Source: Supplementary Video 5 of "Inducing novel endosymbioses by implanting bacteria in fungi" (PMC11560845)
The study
The authors use fluidic force microscopy (FluidFM), a hollow sharpened probe driven by pressure, to place living bacteria directly inside germlings of the filamentous fungus Rhizopus microsporus. They then follow bacteria and fungus by live confocal microscopy.

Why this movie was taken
E. coli is not a natural endosymbiont of this fungus. Here GFP-labelled E. coli K-12 is injected into R. microsporus strain EH (ATCC 62417), a strain that in nature harbours a different bacterium, Mycetohabitans rhizoxinica. The cell wall was softened with enzymes before injection, and the germling was then moved to recovery medium. Grey is bright field; green is bacterial GFP, shown either as a projection of a z-stack or as a single z-section, with contrast adjusted. The large dark shape at the start is the FluidFM probe. The film is a montage of z-stacks, time-lapse images and computer-screen recordings, so magnification and contrast may change between clips. The clock gives time after injection (hh:mm:ss), from 00:00:00 to 22:08:00 in the first and last frames. Scale bar 10 µm in those frames.

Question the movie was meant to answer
What happens to the bacteria and to the fungus after injection, and where are the bacteria found over time?

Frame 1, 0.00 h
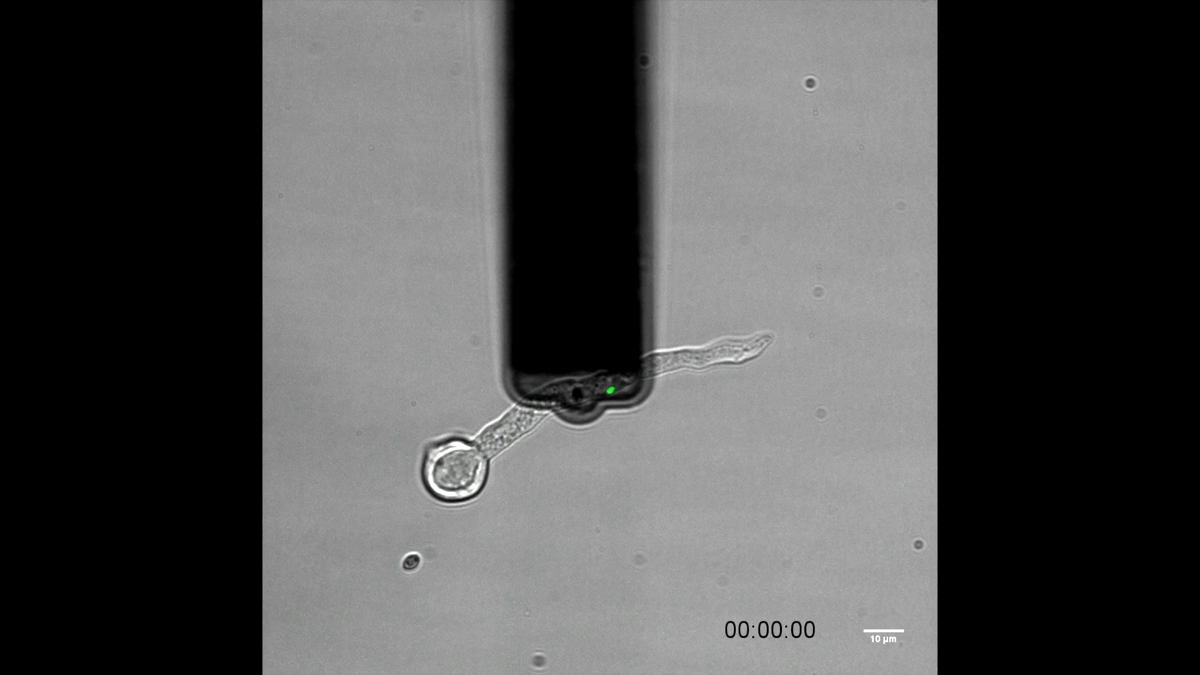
The system is a young Rhizopus microsporus germling: a swollen spore, about 16 µm across, that has sent out a single unbranched germ tube roughly 80 µm long. In Mucoromycota such as this one, germ tubes are largely free of cross-walls, so nuclei, vesicles and organelles share one continuous cytoplasm. Turgor, held in by a chitin- and chitosan-rich wall, drives expansion at the tip, where vesicles deliver new membrane and wall. Streaming and bulk flow could therefore carry an injected bacterium far from its entry point.

At time zero the FluidFM probe lies across the middle of the germ tube, and a single compact GFP signal, about 2–3 µm long, sits within the tube's outline close to the probe's end. That size fits one E. coli cell or a tight pair, though this view alone cannot prove it is in the cytoplasm. The germling seems to have withstood the puncture so far: the spore and tube keep their shape and granular contents, with no obvious outflow of cytoplasm.

The experiment asks whether the fungus reseals and resumes growth, and whether E. coli, which has no evolved partnership with this host, persists, divides, spreads or is contained. M. rhizoxinica, by contrast, is known to live stably inside this fungus.

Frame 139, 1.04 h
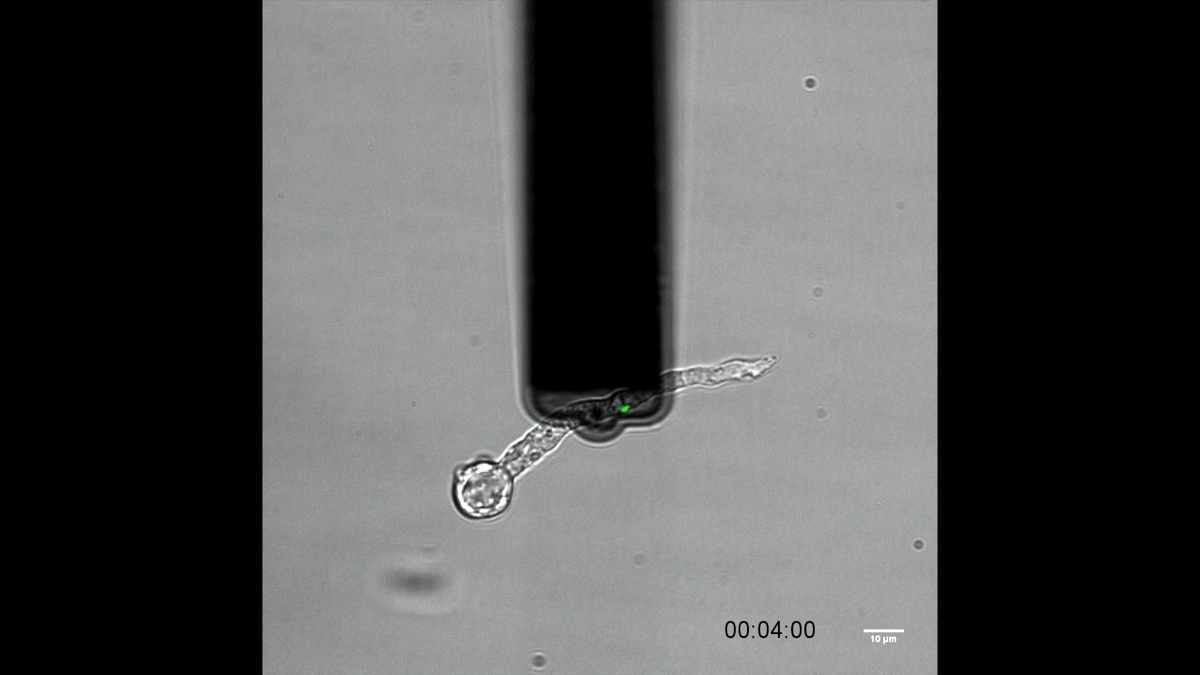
Four minutes after injection by the on-screen clock, the germling appears to be under osmotic or mechanical stress rather than growing. Its spore-to-tip span has shortened by roughly 5–7 µm, the spore looks slightly smaller, the far end of the tube is more pointed, and the cytoplasm has become coarsely granular with vacuole-like bodies. Partial turgor loss through the puncture in the enzyme-softened wall would explain this, with water and some cytosol escaping before the wound plugs. A change in focus or tilt could produce part of it: the neighbouring particle has blurred, and the germling has shifted together with the probe, perhaps because it still clings to it. No burst or gross outflow is visible.

The GFP signal remains a single compact spot in the tube, close to its earlier place beside the probe end, so the bacterium has neither spread nor visibly multiplied. Four minutes is too short for E. coli to complete a division cycle, so this says little yet about its viability or any host response.

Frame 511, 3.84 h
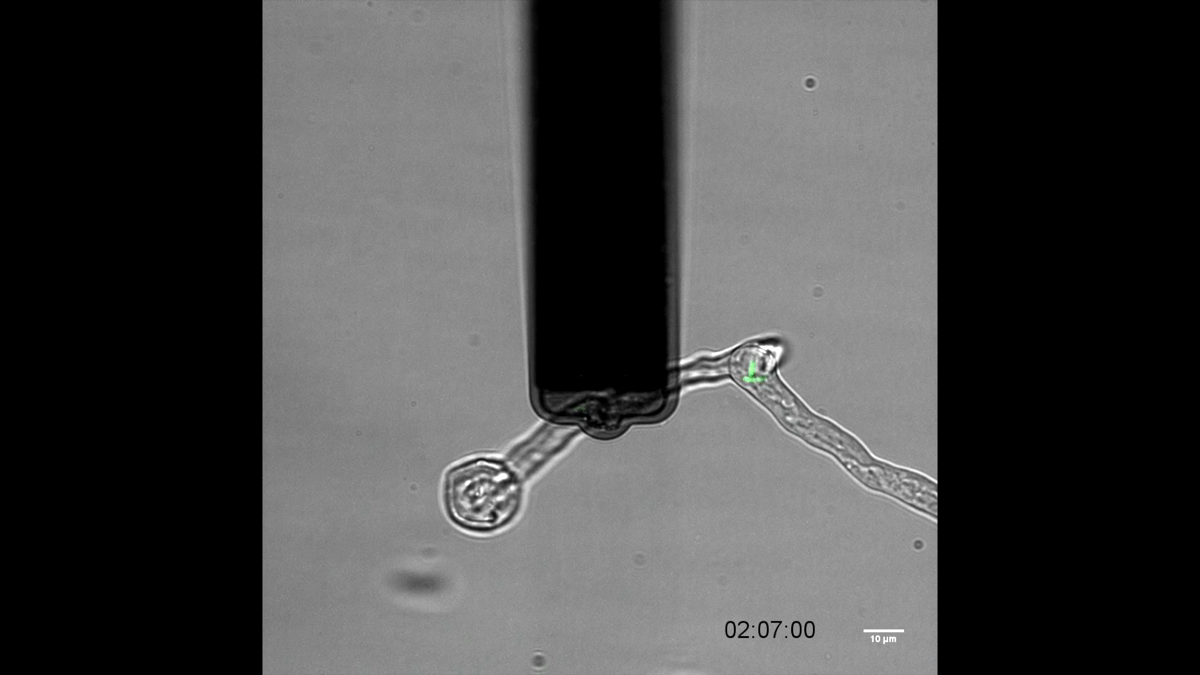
The germling has survived the puncture, regained turgor and resumed polarised growth from a new site. By about 01:05 the spore had swelled from roughly 14–15 to 19 µm across, which supports the earlier idea of a reversible turgor loss and implies that the wound sealed. The old tip stayed stalled. From about 01:10 a new hypha emerged just behind it, then extended at least 40 µm between 01:25 and 01:47, so vesicle delivery was probably redirected to a fresh growth site rather than the damaged apex.

The bacterial signal first moved about 27 µm back toward the spore while it swelled, then reversed as the new tip formed. It grew to about twice its first area by 01:22 and at 01:32 came apart into two rods. The front one ran more than 20 µm ahead to the branch base by 01:35, while the other lingered near the probe until 01:45 and then followed at about 3 µm per minute. At 02:07 rods lie at angles at the branch base. This travel along the tube strongly suggests the bacteria are inside it, probably carried by bulk flow toward whichever part is expanding. Growth followed by separation favours division, though two injected cells drifting apart would look similar.

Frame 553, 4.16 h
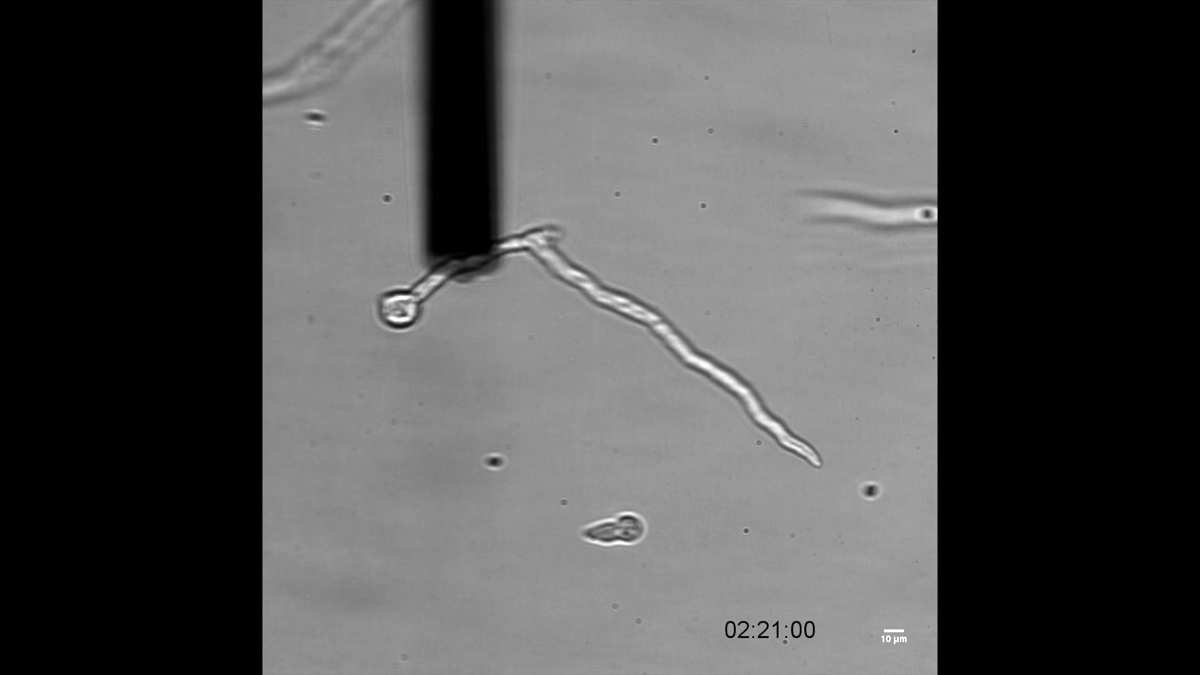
The germling now puts its growth into the new hypha, and the bacteria are moving into it. The lower-magnification view at 02:21 shows this branch is about 175 µm long, far longer than the original tube. Since it emerged at about 01:10, it has averaged roughly 2–3 µm per minute, which requires restored turgor and a sustained supply of vesicles to the tip. The old apex stays stalled.

From 02:07 the GFP-labelled E. coli line up along the branch axis, creep past its base, and by 02:19 lie as two signals about 12 µm apart, one still near the junction. At least two bacteria that had separated in the germ tube have therefore both reached the branch. They advance more slowly than the tip and not together, so they are probably carried by cytoplasmic flow but hindered by organelles, vacuoles or the cell cortex. The missing GFP at 02:21 probably means this focal level lies away from the bacteria, not that they are lost.

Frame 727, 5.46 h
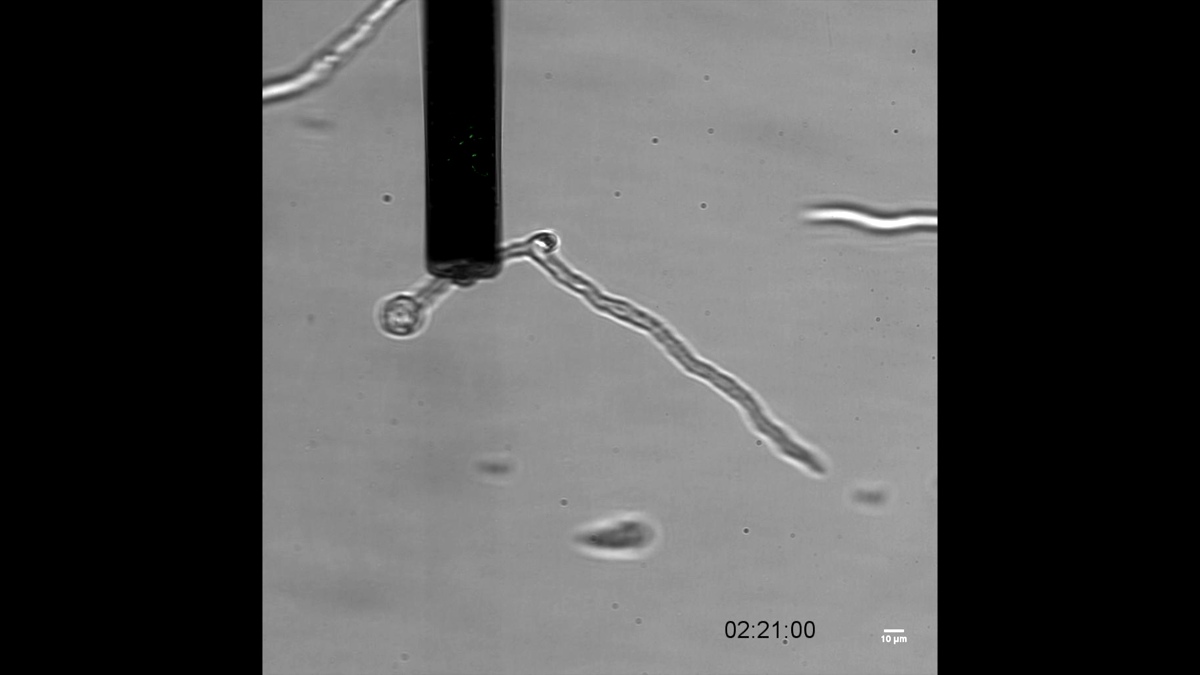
The fungus and bacteria did not measurably change here: the clock stays at 02:21:00 while the focus steps through the germling, so this is depth information, not growth or movement. Where the hyphal walls and granular cytoplasm are sharp, small E. coli GFP signals appear within the new branch near its base, then fade as the focus leaves that level. Sharing a focal level with the hyphal contents strengthens the case that the bacteria are inside rather than stuck to the surface.

At the final level, about ten GFP-labelled cells are visible inside the probe, evidently a leftover reservoir, so they should not be counted as bacteria in the fungus. The stalled apex appears as a rounded stub that comes into focus near this level, probably because it tilts out of the branch's plane.

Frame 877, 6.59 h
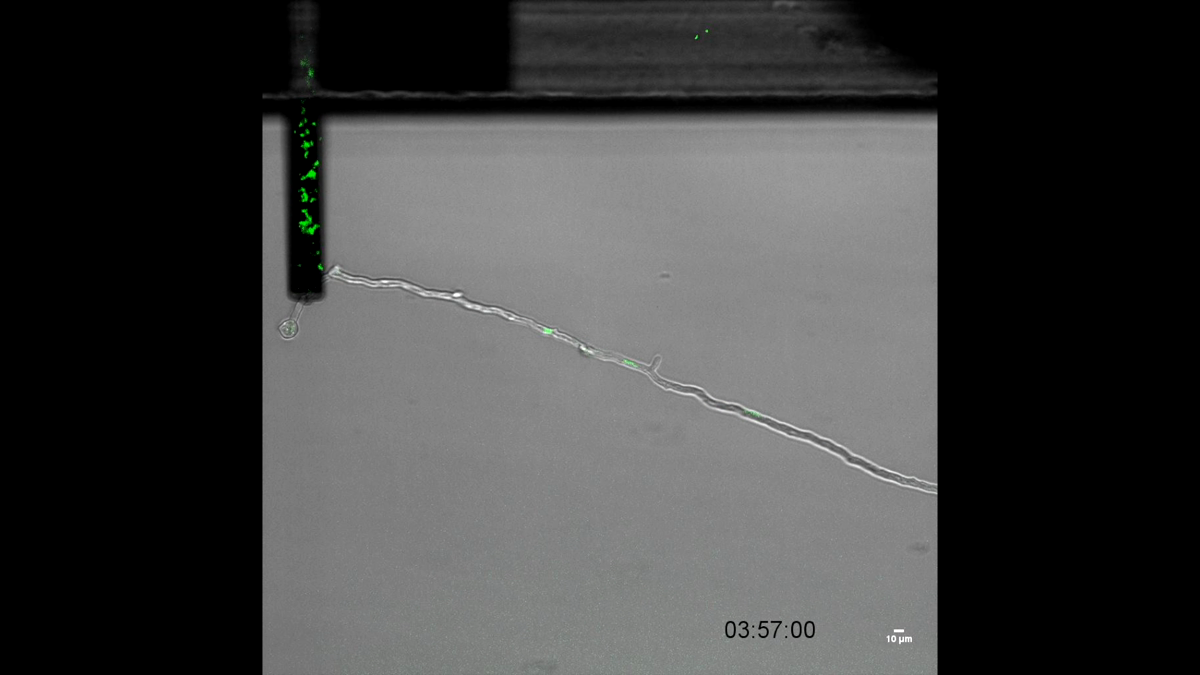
The fungus has switched to fast tip growth, and its cytoplasm is carrying the E. coli forward inside the new hypha. The branch lengthens from about 180 µm at 02:21 to nearly 600 µm at 03:37, about 5 µm per minute, roughly double its earlier average, so the injected bacteria have not visibly slowed it.

Three GFP signals are resolved by 02:34, about 15, 40 and 55 µm from the branch base. They keep their order and reach roughly 220, 310 and 440 µm by 03:57. The leader speeds up to about the tip's growth rate while the rear one lags, so the group stretches out. This fits forward bulk flow that is faster nearer the growing tip; the rear hypha looks vacuolated, and cytoplasm has probably moved ahead.

A side branch has appeared by 03:37 with the leading bacteria beside it, but they continue along the main hypha. Still only three clusters are visible, so there is no rapid proliferation, though clumped daughters could hide slow division.

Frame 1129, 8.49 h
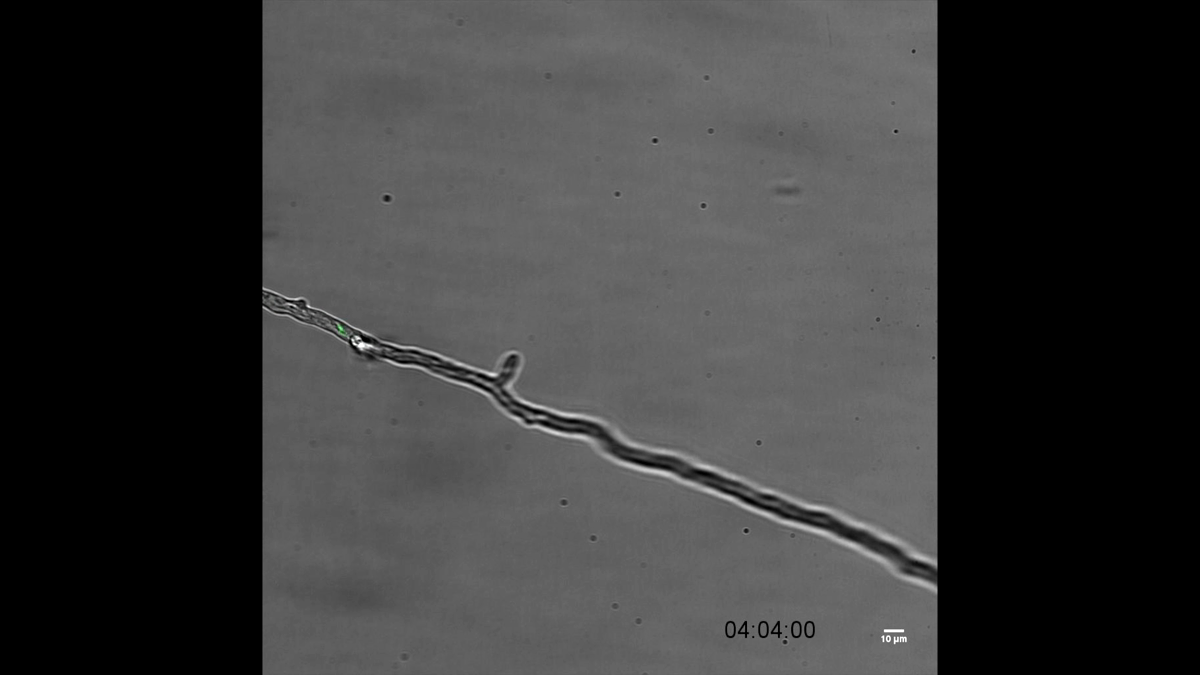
E. coli is still moving along the main hypha in three clusters, inside a fungus that keeps its granular cytoplasm. Between 03:57 and 04:04 the front cluster advanced about 60 µm relative to the side branch, and the middle and rear ones each about 30–35 µm. This supports forward bulk flow that is faster nearer the tip. The middle cluster passed the side branch without entering it. That branch stayed about 16 µm long, so it probably draws little cytoplasm. After that, the focus only steps through depth at 04:04: each cluster appears where its stretch of hypha is sharp, so the bacteria probably lie within the hypha.

The leading cluster is a thin file about 20 µm long, and the middle one about 10 µm with rods at angles. Each therefore holds several cells or abnormally elongated ones. The total is well above the 2–3 µm signal at injection, so my earlier emphasis on three clusters understated likely bacterial growth, though unresolved cells injected at the start could contribute.

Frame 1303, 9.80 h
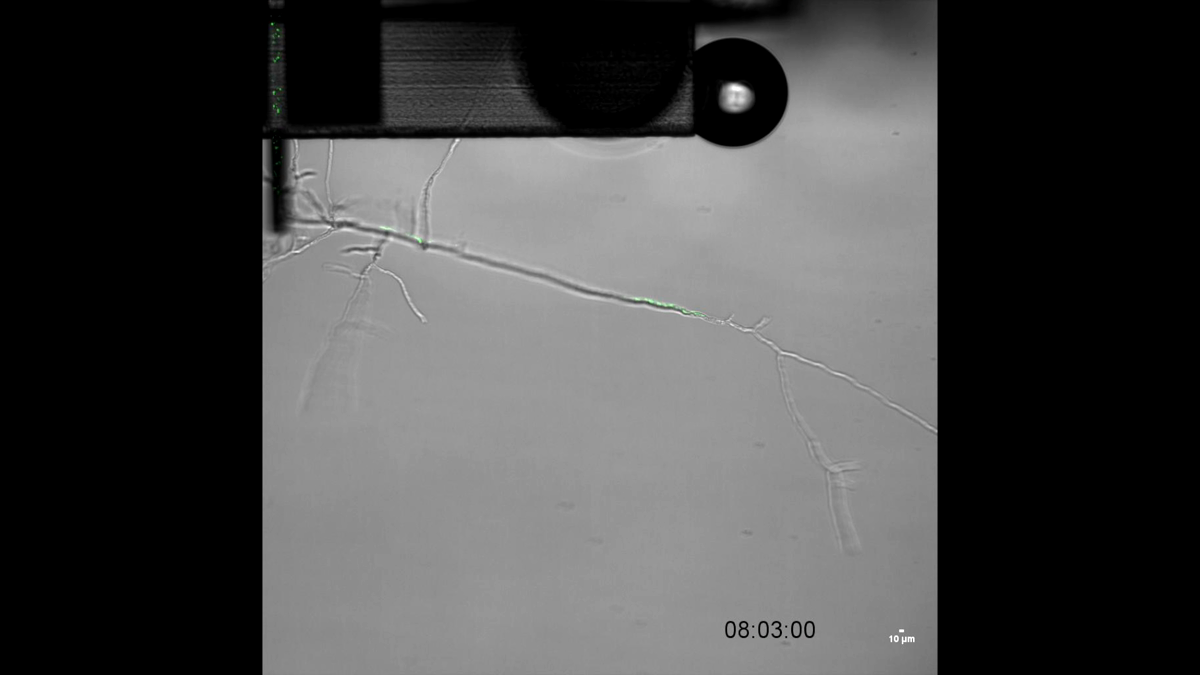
The fungus is changing from one dominant hypha into a branched young mycelium, while E. coli persists inside and very probably multiplies. The main tip advances about 9 µm per minute from 04:15 to 04:40 and leaves the field by 05:19. Side hyphae grow near the germling and along the distal hypha, so growth is not obviously impaired.

The bacteria now move in different directions. Between 05:19 and 06:19 the leading signals run past the distal branch point along the main hypha to near the field edge, and are then no longer seen. A rear pair meanwhile retreats roughly 130–150 µm, keeping its spacing, moves partly forward by 06:39, then back again. By 06:59 some bacteria sit at the base of a lengthening side hypha. New tips probably compete for cytoplasm and redirect bulk flow, so my forward-only flow picture was too simple.

A third cluster jumps about 100 µm or more forward by 06:39 and then stays put. Its rear edge barely moves, yet it lengthens from about 60 µm at 06:09 to over 200 µm at 07:39 and its GFP area roughly quadruples, becoming a nearly continuous column. This strongly favours division, with weak flow or an obstruction there. Its fainter look at 08:03 comes with a change of view, not with bacterial loss.

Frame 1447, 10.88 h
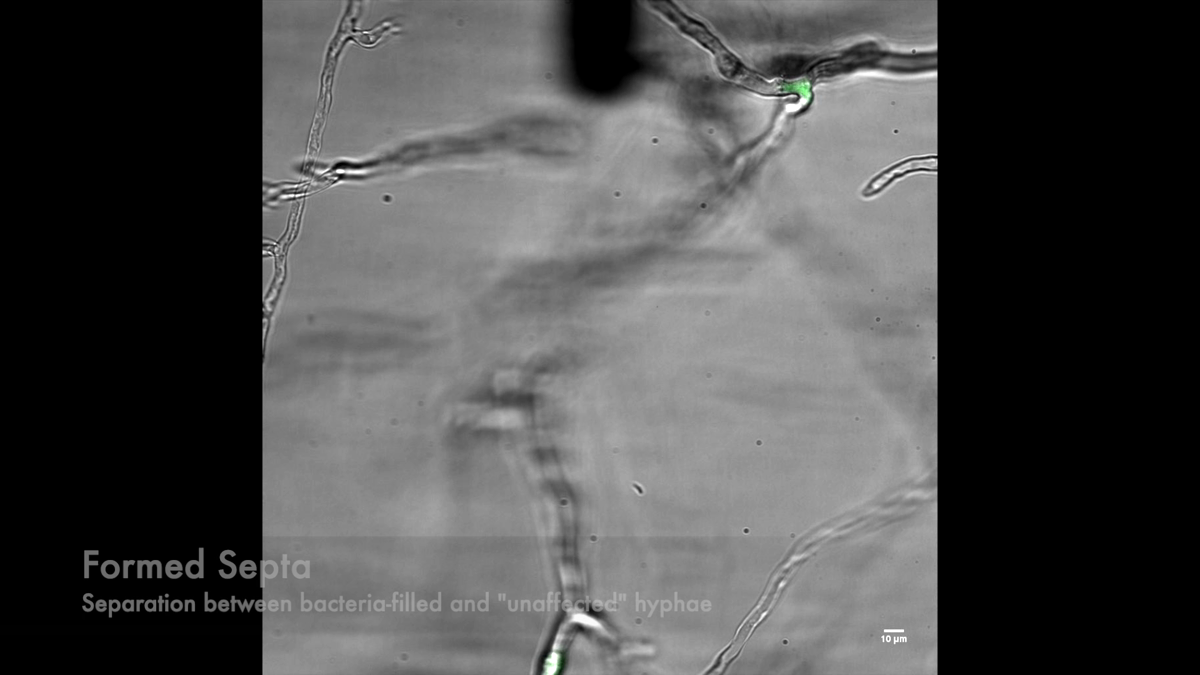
E. coli has switched from being carried by the cytoplasm to filling fixed hyphal segments, while the fungus keeps branching around them. The distal column becomes solid and brighter between 08:33 and about 11:33, and branched segments near the germling fill by 12:33, which makes proliferation clear. From 10:03 the column's rear edge keeps its place, even as the whole hypha swings aside, which favours an obstruction there.

The packed hyphae then leak. At 15:03 a GFP patch about 20 by 50 µm spreads beyond the hyphal outline at the column's far end, with loose granules beside it, and is gone 30 minutes later. At 15:33 a speckled cloud over 100 µm across lies beside a branch near the germling, also briefly. Both look like bacteria released from ruptured hyphae. From 15:33 specks appear beyond the column and by 19:33 form a large scattered cloud outside any hypha, while the column thins; its exact source is unseen.

The movie's caption attributes separation to septa between bacteria-filled and "unaffected" hyphae. The magnified view fits: GFP stops abruptly at a branch junction, although I cannot clearly resolve the cross-wall. Mucoromycota typically wall off damaged or ageing hyphae, so this is probably containment. It looks incomplete, as GFP enters a side branch near the germling from 16:03 and fills a long stretch of it by 19:33.

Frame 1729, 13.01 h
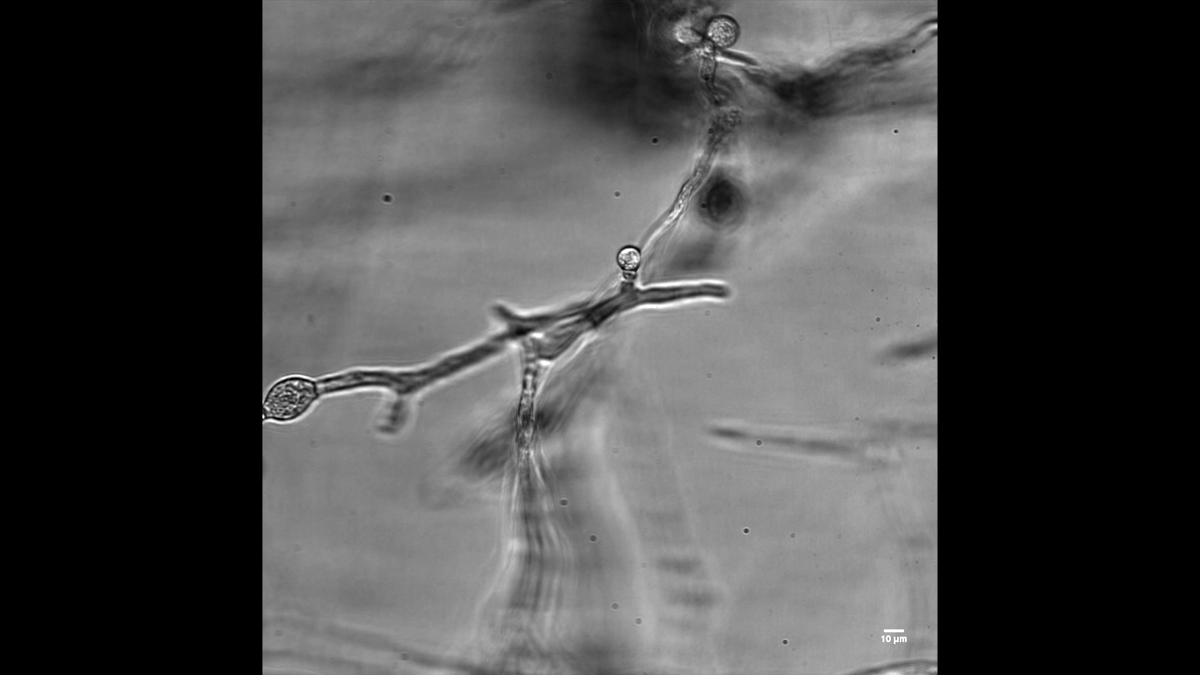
The fungus has become a patchwork of E. coli-filled and bacteria-free compartments. This interval steps through depth, so appearing and disappearing hyphae do not show growth or bacterial loss. The lower hypha is tilted, and its GFP climbs continuously from one level to the next: bacteria fill at least 150 µm of it and a short side branch, so stretches that look empty at one level are packed at another. The real limit comes at its upper end, where the column stops in a rounded face just before a narrow neck. The granular, vacuolated hypha beyond stays free of GFP when it too comes into focus. Focus alone cannot easily explain that boundary, so it supports a compartment, although the septum itself is only hinted at.

Farther through the stack, the hyphae form rounded or pear-shaped swellings about 12–25 µm across, some on short stalks and one with an apparent cross-wall at its neck. One lies beside a segment with weak GFP, but others have no visible GFP. These are probably stress-swollen tips or chlamydospore-like cells, into which Mucoromycota often pack cytoplasm; wall weakness is another possibility. A nearby thin hypha looks vacuolated, consistent with cytoplasm having withdrawn. Whether bacteria triggered this cannot be judged without an uninjected control.

